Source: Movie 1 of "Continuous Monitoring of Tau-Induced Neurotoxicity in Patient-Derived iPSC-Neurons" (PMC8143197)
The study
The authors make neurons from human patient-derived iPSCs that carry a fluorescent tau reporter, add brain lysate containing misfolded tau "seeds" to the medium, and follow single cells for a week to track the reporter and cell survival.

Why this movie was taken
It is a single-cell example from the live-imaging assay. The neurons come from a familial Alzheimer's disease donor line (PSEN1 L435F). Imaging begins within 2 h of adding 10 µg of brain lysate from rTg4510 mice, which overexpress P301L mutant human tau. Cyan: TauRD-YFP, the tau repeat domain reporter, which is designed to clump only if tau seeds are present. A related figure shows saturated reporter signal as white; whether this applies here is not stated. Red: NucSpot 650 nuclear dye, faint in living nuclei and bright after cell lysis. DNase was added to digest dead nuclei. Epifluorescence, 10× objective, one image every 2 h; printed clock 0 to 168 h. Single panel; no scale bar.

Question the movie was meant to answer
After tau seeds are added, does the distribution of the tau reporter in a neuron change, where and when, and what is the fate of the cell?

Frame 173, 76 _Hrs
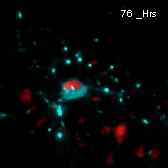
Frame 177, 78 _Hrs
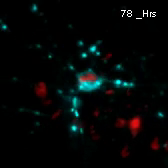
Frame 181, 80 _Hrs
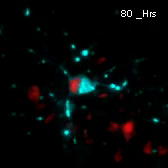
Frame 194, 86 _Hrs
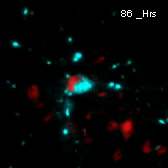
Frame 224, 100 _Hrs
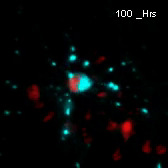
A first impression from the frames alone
A NucSpot-positive soma keeps remodelling, gains reporter and collects aggregates for more than 30 h. Frames: after strong nuclear NucSpot at 76 h the nucleus shifts side and orientation, reporter condenses to a wedge then a mass, and puncta from several directions join or touch the soma through about 112 h. The notes measured a modest reporter gain. Established: a lysed neuron lacks ATP, should not run motors and should lose soluble protein. Inference: either the dye can enter some aggregate-laden neurons before irreversible lysis, or the collection is done by something else (neighbouring neurites, passive retraction, another cell). If the first, the assay's death time would be too early for this class of cell. The notes prefer lysis, and retained reporter alone does not argue against it.

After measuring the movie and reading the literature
Bright nuclear dye came before this neuron's death
In one human neuron filled with tau clumps, the nucleus took up a bright "death dye" about 45 hours before the time at which the authors' own figure and movie place its death, and in between it kept moving and gathering clumps.

First, what could not be tested: there is no second viability signal, so nobody can say from this movie that the membrane was intact after the flash. And in the paper's other movies the full pattern does not clearly repeat: of 14 early-bright cells, nuclear shape change was greater before than after death in 9, at p<=0.05 in only 3, one being this cell. The claim below is about one neuron.

In that neuron the observation holds. At about 76 h the nucleus goes from barely visible to bright in NucSpot while debris keeps its brightness; the same cell in Movie 3 shows the same step. For some 45 h afterwards the nucleus is pushed aside and swings round a growing reporter mass, puncta move inward, and soma reporter rises modestly to a maximum at 108 h. Then, at about 122-124 h, the nucleus lobes and shrinks and reporter falls. Nuclear movement is 1.11 px per image before and 0.29 after; a piece of debris measured the same way is 0.34 in both periods. The late stillness shows what a dead cell looks like here, and the 76-120 h period does not look like it.

The reader's puzzle came from taking 76 h as lysis. Movie 3 lays out 100 cells apparently in order of death. This neuron matches position 61 (r=0.95), and the other tiles place that position at 123 h (95% 118-129 h); none of its 16 neighbours peaks before 90 h. Figure 3C-F shows the same neuron with death at "61 hr", an image number equal to about 122 h. The paper reports aggregates collecting in the soma before death. It does not mention the earlier brightening, and in Fig. 3E saturated reporter covers the red nucleus. Fig. 4, cited by the movie caption, does not show the cell.

Against this reading, the caption equates a flash with lysis, the only large red jump is at 76 h, and red is then already near its displayed maximum. I put the chance that the cell had not fully lysed at 76 h at 0.8.

So one branch of the interpretation is supported in one cell; its consequence, deaths read too early, is not, because the authors appear to have scored the later event. Aggregate load is not shown to matter. Early brightening looks commoner in PSEN1 tiles (11/81 v 3/73, p=0.051), a post hoc lead. The reason for early dye gain is untested. Permeant-dye work already shows nuclear change before membrane failure, so this is a new case of a known kind.

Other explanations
(a) Lysis at 76 h with passive retraction of a corpse. For: caption; red near its maximum already at 76 h; neurites can retract passively. Against: movement does not decay from 76 h but ends near 122 h, reporter rises first, and the death order says about 123 h. About 0.12.
(b) The red nucleus belongs to another cell, or an unlabelled cell is doing the moving. For: it appears within one interval during a stage/focus jump, and glia are unlabelled. Against: red fills the reporter's nuclear void, has neuronal nuclear size, stays complementary to the cyan mass and fragments in place. About 0.07.
(c) Gain, splice or drift artefact. Against: debris brightness flat, second encode agrees, control debris motion unchanged. <0.02.
(d) White late soma is pseudocoloured saturated reporter. Saturated puncta outside the soma have red about 20-30 through 116 h (3-39 px per frame; 62 on 5 px at 134 h) v about 119-160 in the soma at 88-134 h, so mainly red-cyan overlap.
(e) Aggregate load causes early dye gain. Not supported: PSEN1 median lead 6 h with v 8 h without aggregate, p=0.22; control 5 v 4 h, p=0.28.

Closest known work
Nearest: PMC8143197 (source; passages opened): same cell, aggregate collection before death, death marked at about 122 h. Left as new: only that NucSpot was already bright from 76 h in this cell.
PMC3599614 (passages opened): in neurons with permeant Hoechst, nuclei condense while still PI-negative, so nuclear dye change can precede membrane failure; 6 h only, other dyes, no tau, no collection of aggregates.
PMC10329692 (passages opened): nuclear condensation and blebbing are reversible in stressed neuronal lines; other stressor and cells.
PMC8421388 GEDI (passages opened): death markers differ in timing and intercalating dyes tend to lag; here a dye leads.
PMC9449453 (passages opened): nuclear morphology classifies death; no early dye phase in those passages.
PMC12018045 (passages opened): tau-dependent death in iPSC neurons; no matching single-cell event found.
PMC11441076 (abstract only): tangle-bearing neurons die less often in mice.

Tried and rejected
Gain, drift and focus as cause (debris brightness flat; control debris motion flat). White as reporter pseudocolour. Aggregate dependence of early dye gain (p=0.22, 0.28). Repeat of post-flash activity in other early-bright tiles: 9 of 14 in the expected direction, 3 at p<=0.05 uncorrected, 5 opposite: does not support a general claim. Reporter gain during the bright phase in those tiles: ratio 0.61-1.32, 7 of 14 above 1.0 or equal, so no general gain. Image starts from frame differences missed quiet images; clock anchors used instead. Tiles 39, 43 and 21 are crowded and weak. Searches found no paper on early NucSpot brightening in neurons.

